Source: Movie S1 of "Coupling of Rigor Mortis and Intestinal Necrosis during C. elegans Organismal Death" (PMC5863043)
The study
The authors kill young adult worms with a lethal oxidant or heat, or follow worms dying of old age, and film body length, muscle and intestinal fluorescence to learn what happens in the tissues as the whole animal dies.

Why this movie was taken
It is part of the basic description of death by tert-butylhydroperoxide (tBOOH; 14% in the standard assay). One young adult hermaphrodite carries pmyo-3::GFP, which labels body wall muscles (apparently the grey signal). Blue is apparently the autofluorescence seen under UV light; in the intestine it comes from anthranilates in gut granules (lysosome-related organelles), and the authors use changes in it as a marker of intestinal necrosis. Single panel; 137 frames covering 34 min of real time, so about 15 s apart if evenly spaced. No clock, scale bar or head/tail label is visible in the two frames checked. The small worm-shaped object below the animal is not identified by the paper.

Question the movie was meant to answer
Do the body wall muscles, body shape and blue fluorescence change during tBOOH killing, and if so when and where along the body?

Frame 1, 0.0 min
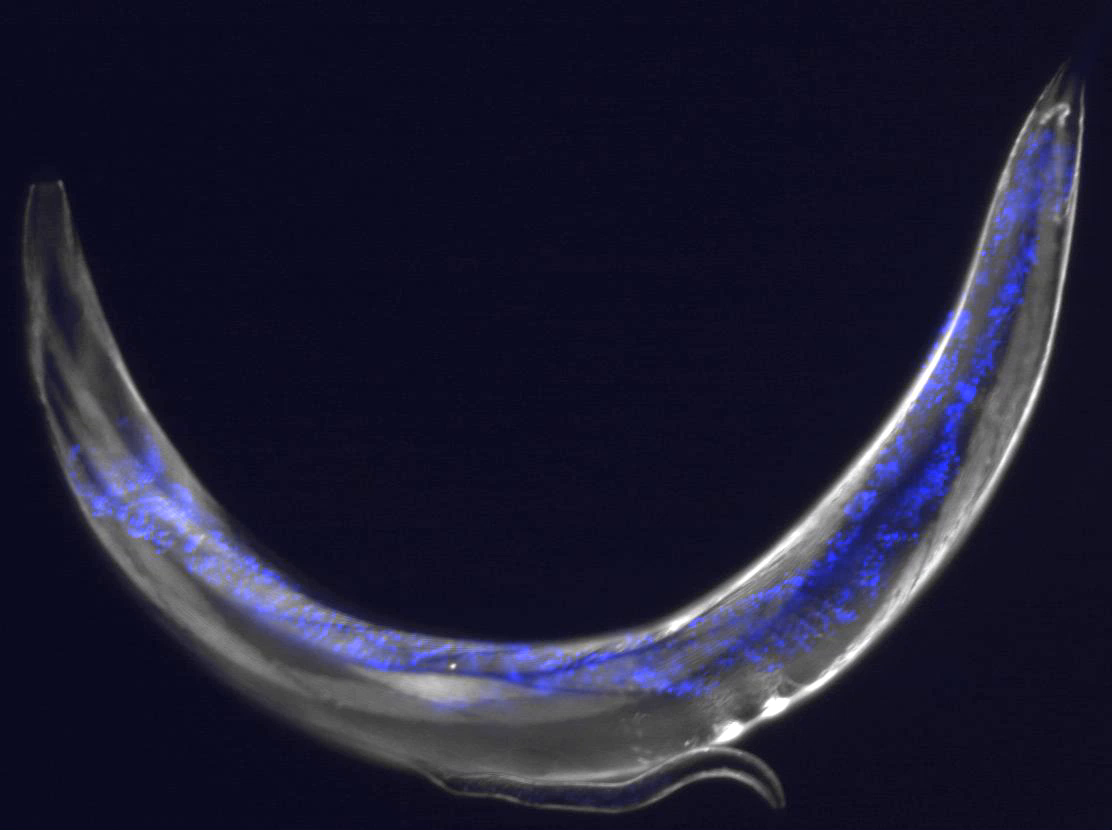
The body of this young adult hermaphrodite is a pressurised tube: a flexible cuticle surrounds four lengthwise bands of body wall muscle, with the intestine and gonad inside. Muscle normally contracts against internal pressure, and calcium pumps driven by ATP let it relax again, so body length partly reports muscle state. The intestine is a tube of about 20 large cells whose acidic gut granules hold anthranilates. Granule rupture would release and de-quench this fluorescence, making intestinal necrosis visible. tBOOH, an organic peroxide, oxidises lipids and thiols; the experiment asks which tissue fails first, and where.

The granule-free stretch at the blunt end fits the pharynx, so that end is probably the head. At the tapered end, the intestine runs nearly to the tip, where a small GFP-positive structure is probably enteric muscle of the tail. Bright paired patches at mid-body are probably vulval muscles, which also express myo-3, placing the ventral side on the outer curve.

The gut granules are still discrete, with no diffuse flood of fluorescence, which suggests that they largely retain their contents. The muscle bands look continuous, and the body is long and smoothly curved. One frame cannot show whether the worm still moves, or how long it has been exposed.

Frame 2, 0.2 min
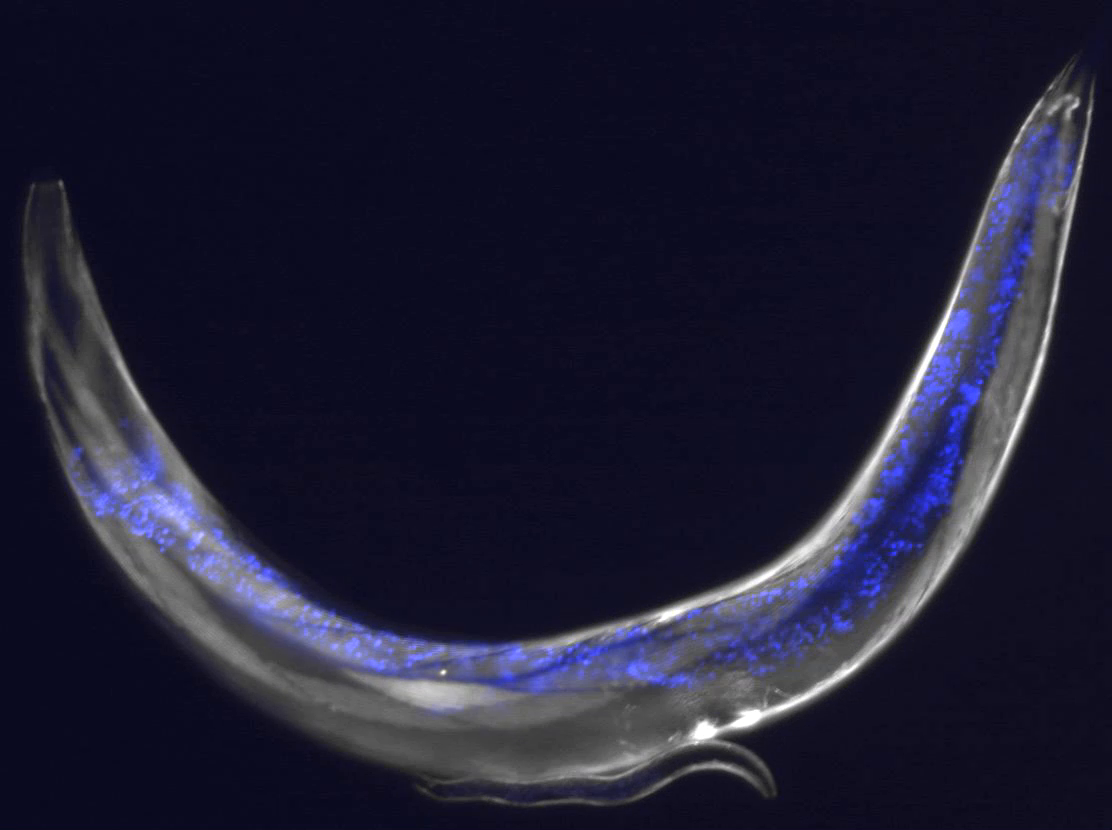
The posterior body wall muscles probably still contract and relax. In about 15 s, the dorsal bend behind the vulva sharpens while the mid-body just ahead of it straightens, and the vulval muscles shift toward the head. Curvature is therefore redistributed along the worm rather than the whole animal drifting, since the head and anterior third barely move. The likely cause is dorsal muscle shortening at the bend as ventral muscle opposite lengthens, with the reverse balance farther forward. That would require excitable muscle and enough ATP to pump calcium for relaxation, so the animal is probably still alive. A passive push cannot be excluded from two frames, and the still anterior may be resting, held or already impaired.

The body has not clearly shortened overall, so this looks like local bending rather than body-wide hypercontraction. Intestinal granules move with the tissue and stay discrete, giving no sign yet of granule rupture or intestinal necrosis.

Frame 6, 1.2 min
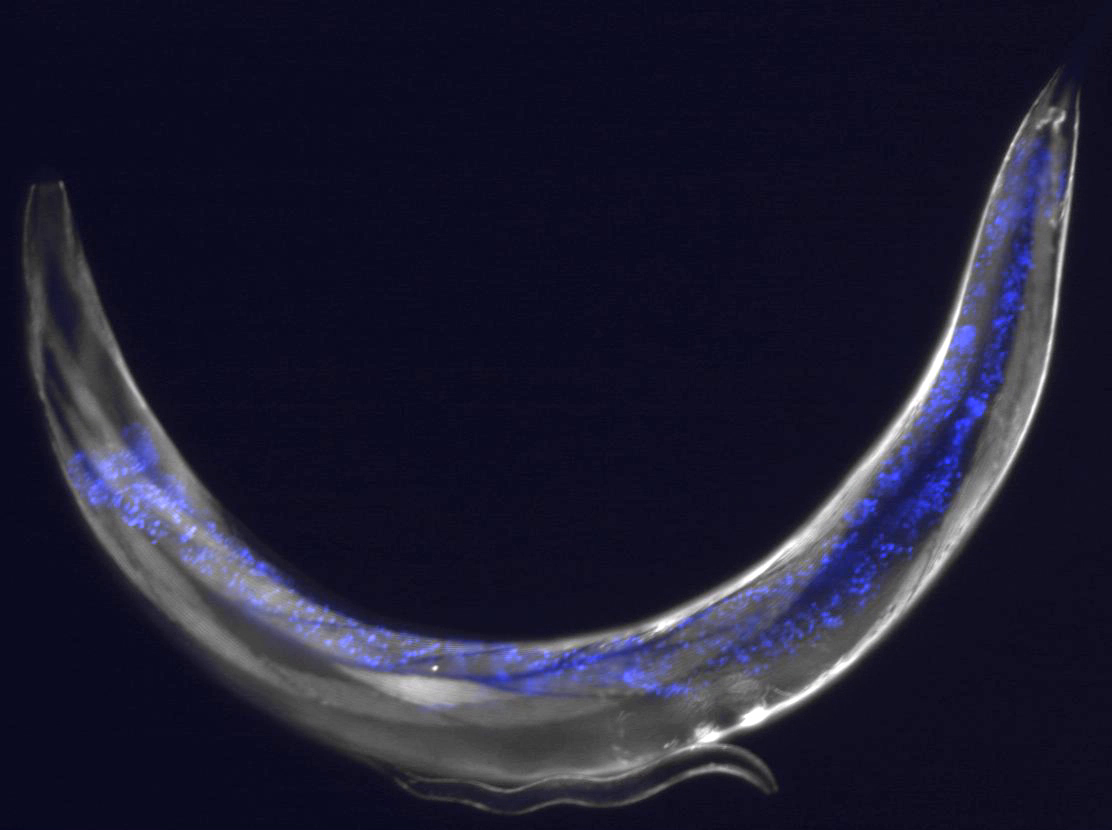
The posterior body wall muscles probably release the local bend seen earlier, with tension redistributed along the dorsal and ventral bands. The kink behind the vulva opens into a smooth arc by 0.8 min. The tail tip then keeps shifting slightly back and forth from one frame to the next, up to 1.2 min. Passive elastic recoil of the cuticle could open a bend once, but would not readily reverse direction, so these small reversals strengthen the case for excitable, living muscle. The head and anterior body stay nearly still, and there is no overall shortening that would indicate body-wide hypercontraction.

The intestinal granules stay discrete everywhere, including in the first cells behind the pharynx, so there is no sign yet of rupture. Granule fluorescence does weaken, by roughly a tenth in the posterior and more in mid-body, without any diffuse glow replacing it. UV bleaching is the simplest explanation; early oxidation of anthranilates or a gradual loss of granule contents could look the same.

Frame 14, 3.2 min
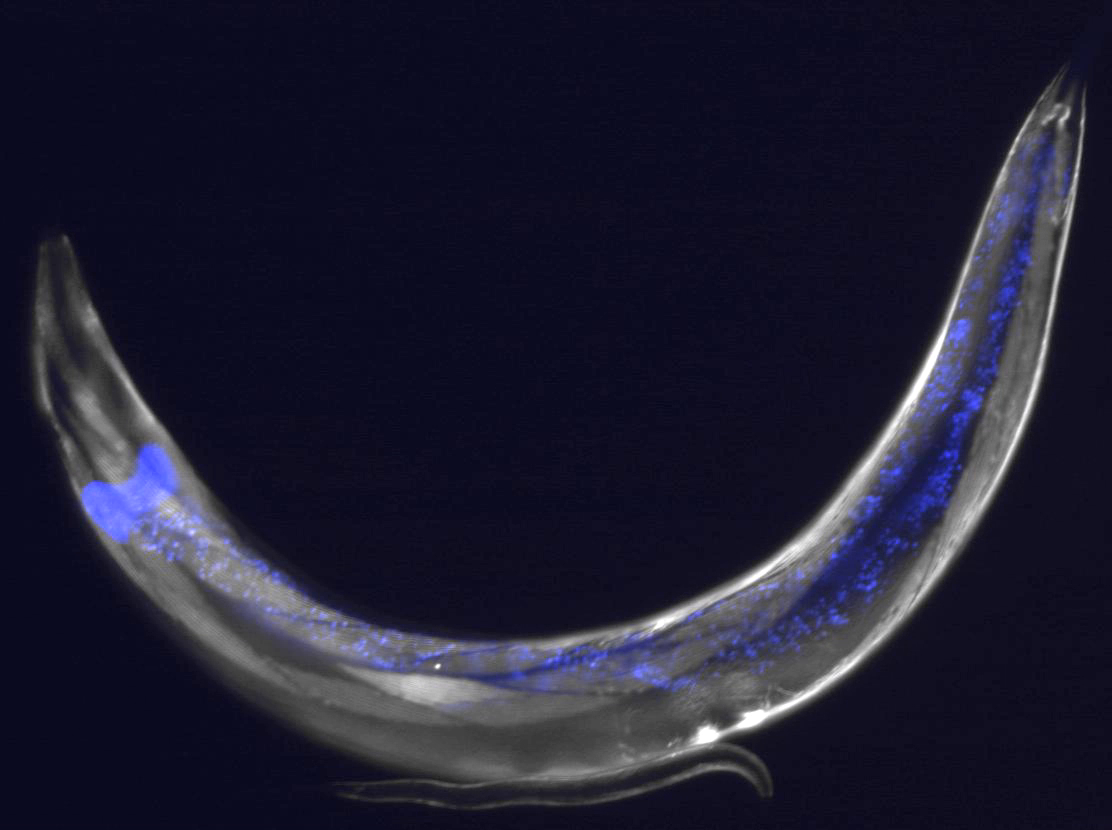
The first ring of intestinal cells, just behind the pharynx, now fails abruptly. Granules remain discernible there until 2.5 min; diffuse signal rises at 2.8 min, first in the cells dorsal and ventral to the pharynx, and fills the ring by 3.2 min. This suggests that gut granules ruptured within about half a minute, releasing and de-quenching anthranilates in early necrosis. The signal stops sharply at the next cells, whose granules stay discrete, so contents seem confined by cell borders.

The head muscles contract first. The tail makes a last small movement by 1.5 min and the posterior then goes still; the head begins to draw back by about 1.8 to 2 min and accelerates from 2.5 min, narrowing while the vulval region and tail barely move. Failing calcium control and falling ATP could drive both events, producing a rigor-like contraction in muscle and protease activation in intestine. The shortening head could also press the pharynx into this ring: a companion movie with a labelled pharynx shows it kinking backward before the ring flares, but the pharynx is not labelled here. The retraction could still be voluntary; lasting, spreading shortening would favour hypercontraction.

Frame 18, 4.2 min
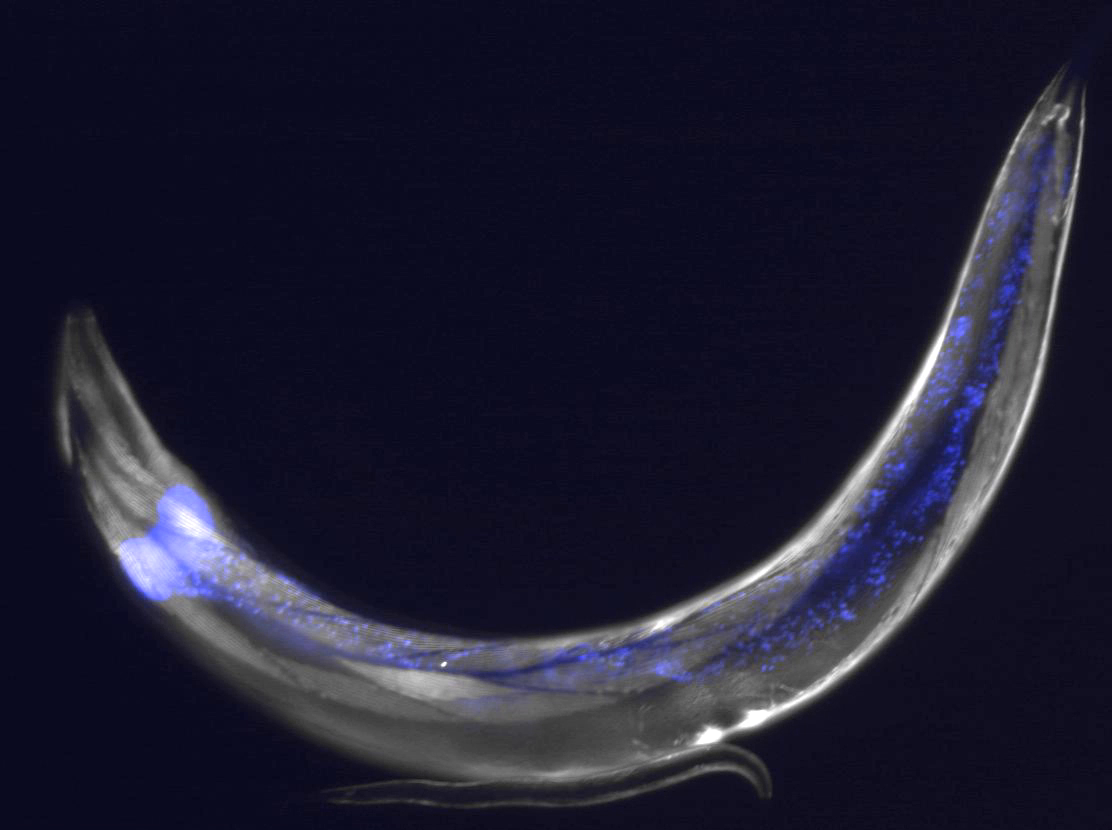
The anterior body wall muscles are now probably in sustained hypercontraction. The head keeps drawing back steadily, with no relaxation, for the full minute, and loses nearly a fifth of its length ahead of the necrotic intestinal ring. The stretch from that ring to mid-body shortens by roughly 10% and thickens slightly, so the contraction has spread behind the head, while the vulva and tail stay put. The lasting, spreading shortening makes a voluntary withdrawal less likely. Muscle may be failing to clear calcium or release its cross-bridges as ATP falls, though these frames measure neither.

The first intestinal ring stays diffusely bright, which fits lasting granule rupture rather than a transient change. Faint haze now reaches just behind it, but granules there remain discrete and are being crowded together by the shortening, so spread of necrosis to the next cells is not yet established. The grey signal over the ring also rises steadily; denser contracted muscle could contribute, but spillover of intestinal fluorescence could look the same.

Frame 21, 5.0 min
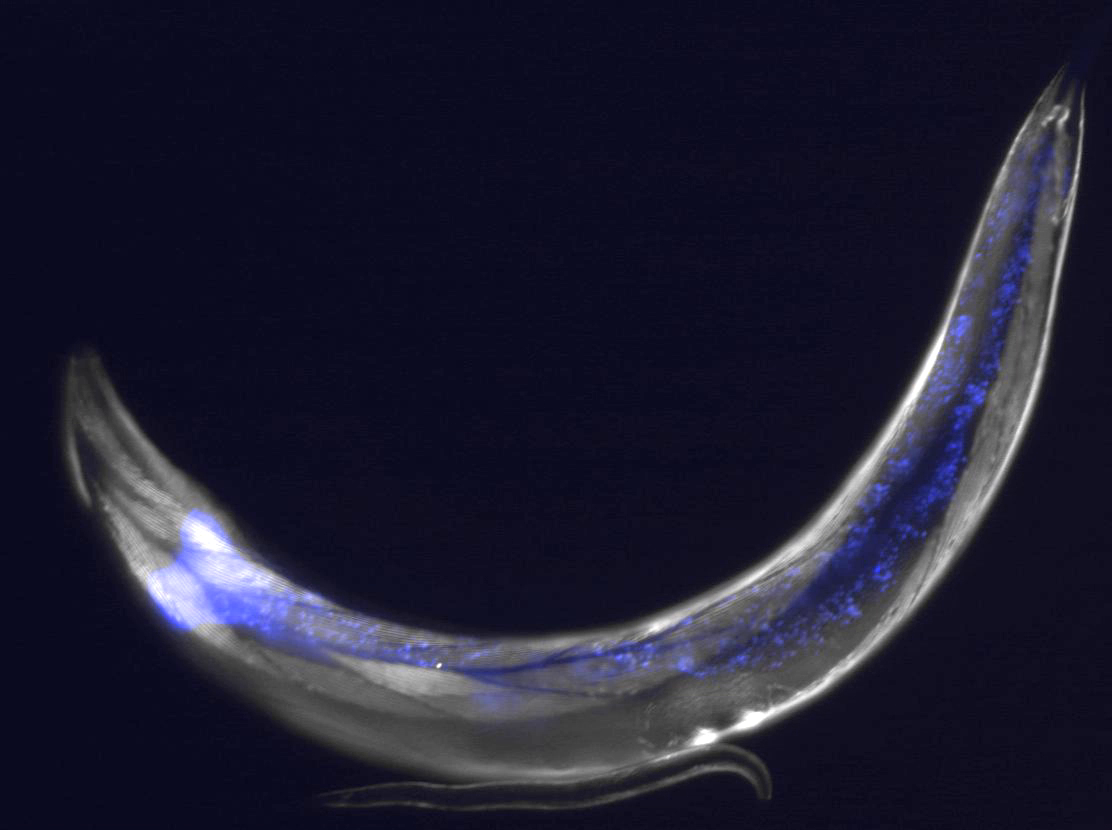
Necrosis now appears to pass from the first intestinal ring into the cells behind it. Haze just behind the ring at 4.5 min becomes a brighter, diffuse block with a fairly sharp rear edge by 4.8 min, and it extends farther by 5.0 min. Some granules still show within it, so rupture is probably incomplete. This stepped advance supports cell-by-cell failure. In earlier work on worm death, calcium spread between intestinal cells through innexin gap junctions; that could explain the advance, but so could oxidant reaching anterior cells first.

The anterior body wall muscles keep shortening without relaxing. The stretch from the ring to mid-body loses roughly another 10%, while the mid-body and vulval muscles are drawn slightly headward and the tail stays still. Muscle striations remain visible over the failing intestine, so contraction proceeds with sarcomeres still ordered.

A faint mid-body haze also strengthens, perhaps from a deeper intestinal cell, but posterior granules remain discrete.

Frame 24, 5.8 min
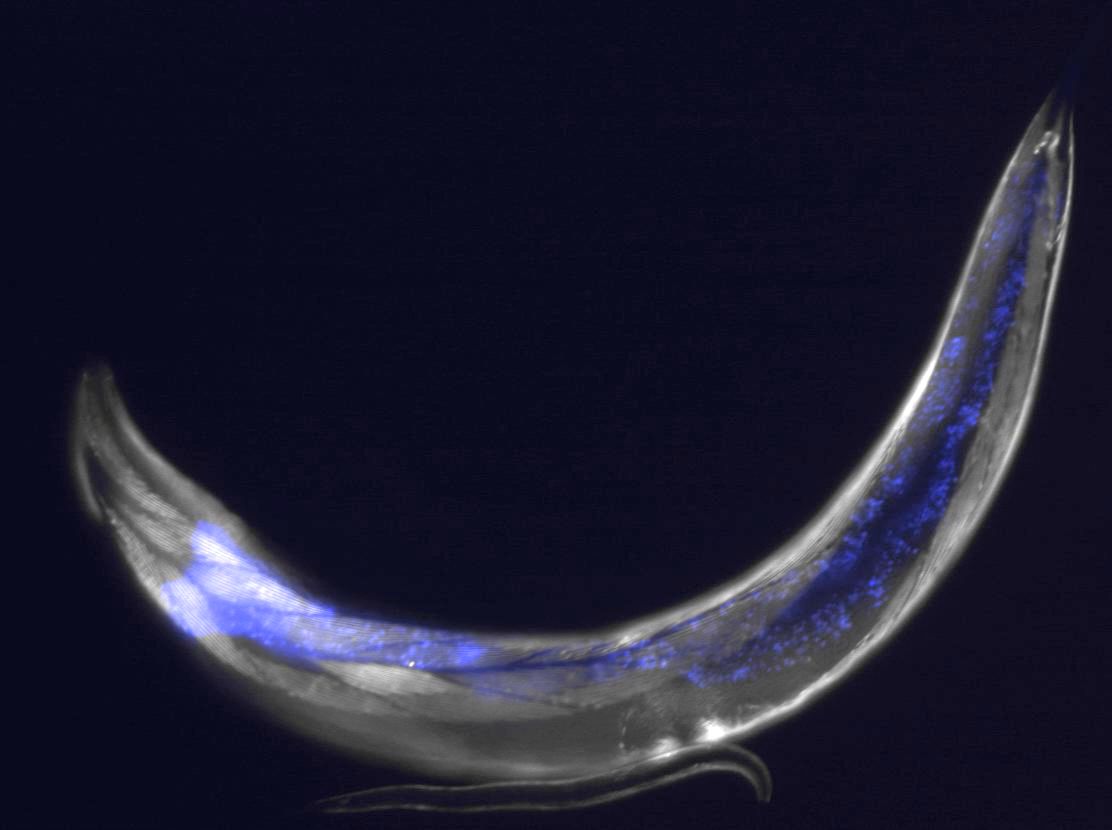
Necrosis now appears to claim another set of intestinal cells. At 5.2 min the diffuse block behind the first ring still ends sharply against cells with discrete granules; by 5.5 min haze rises in those cells, and by 5.8 min they glow along most of their length to a new rear edge. Haze filling a compartment, rather than creeping evenly, supports anthranilate release within cell borders and successive cell failure. Bright granules persist there, so rupture is probably incomplete. Cells around and behind the vulva keep discrete granules.

Anterior body wall muscles keep shortening: the stretch overlying the failing intestine loses roughly another 15%. The vulva and tail now move headward, but their spacing barely changes, so the posterior is probably dragged rather than contracting. Muscle shortening and intestinal failure thus occupy similar regions, consistent with a shared calcium or energy failure, or with oxidant damage reaching the anterior first; neither calcium nor ATP is measured here.

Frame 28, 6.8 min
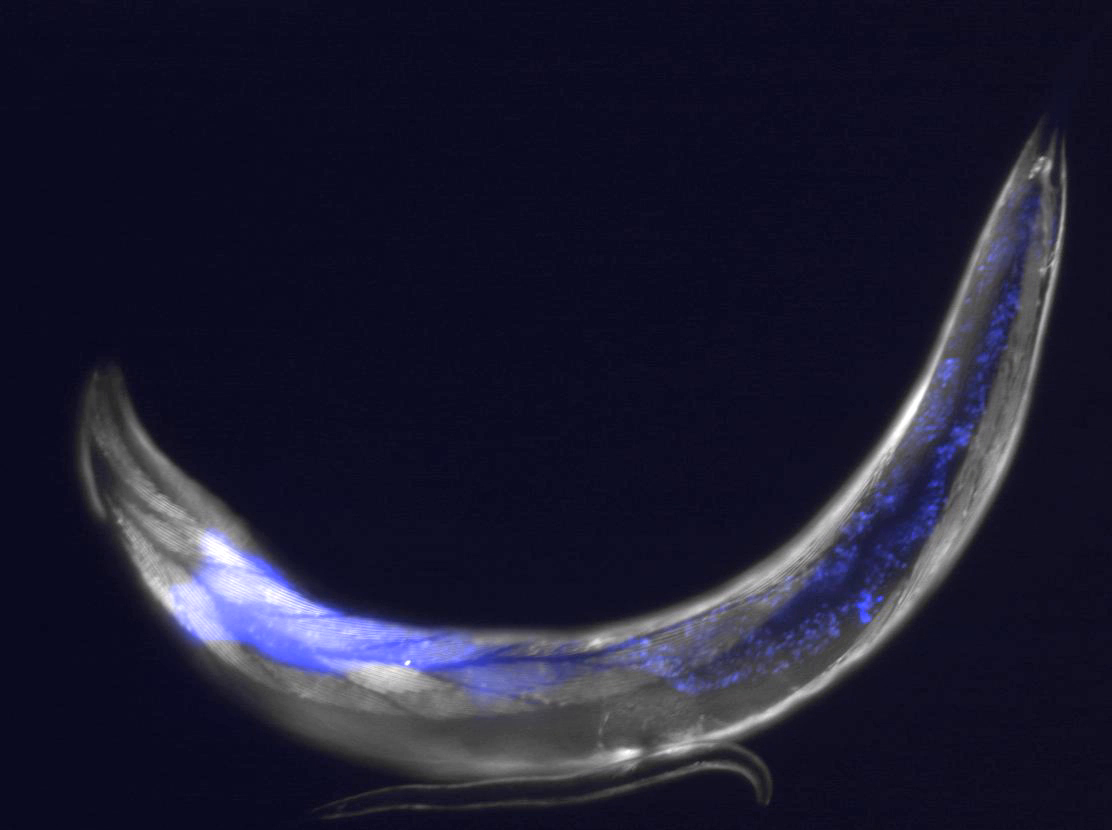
Intestinal cells that began failing by 5.8 min now appear to complete gut granule rupture. Their remaining bright granules fade into an even, stronger glow, mostly by 6.2 to 6.5 min, as expected if anthranilates spread into the cytoplasm. Their rear border stays sharp and roughly fixed relative to the overlying muscle, so content release is filling in committed cells rather than creeping through tissue. Next to that border, a deeper, more ventral cell glows diffusely and brightens steadily, and is probably the next to fail; this supports the suspicion that its earlier haze was an early stage of necrosis. Intestinal cells around and behind the vulva still hold discrete granules.

Anterior body wall muscles keep shortening, perhaps more slowly: the stretch from the first ring to the vulva loses roughly 5 to 10%, with striations still clear. The vulva and tail move headward together, so the posterior is probably still mostly being pulled. The vulval muscle signal dims, but tilt or focus could explain that as readily as GFP loss.

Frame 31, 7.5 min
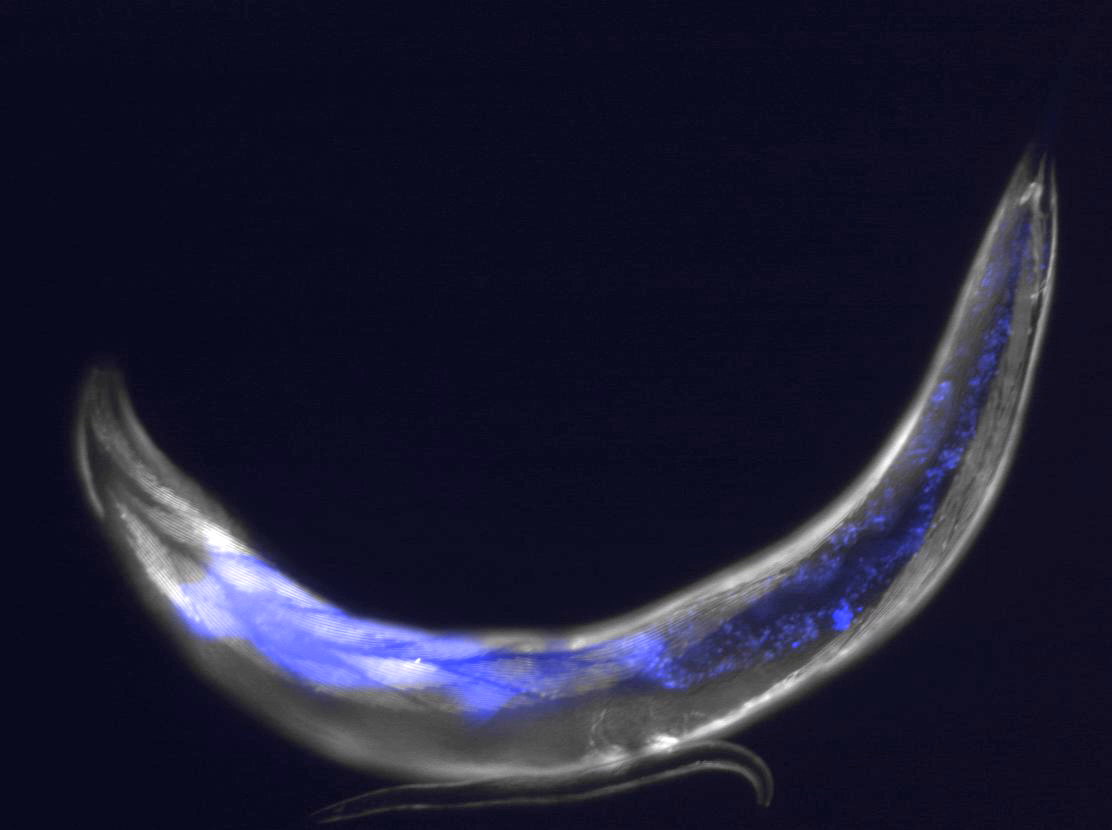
The intestinal failure has reached the level of the vulva. The deeper ventral cell suspected of being next changes from patchy haze to a strong diffuse glow, mostly between 7.0 and 7.5 min, which fits gut granule rupture and bears out the suspicion. By 7.5 min haze also rises sharply at the front edge of the granule-rich cells dorsal to the vulva, barely apparent at 7.2 min, while granules there are still visible, so rupture is probably just starting. The dimmer stretch between may be intestine lying deeper; alternatively, this is a separate start, as a second mid-body focus sometimes appears in other dying adults (PMC3720247). Posterior granules stay discrete.

Muscle shortening now concentrates in the mid-body: the stretch just ahead of the vulva loses roughly 10%, whereas muscle over the earliest failed cells stops shortening and lengthens by a few per cent. The tail travels farther headward than the vulva, so the distance between them falls by about 2%. The posterior may therefore be starting to contract rather than only being dragged, though a slight roll of the body could contribute. The paired vulval muscle signal reappears, favouring tilt or focus over GFP loss for its earlier dimming.

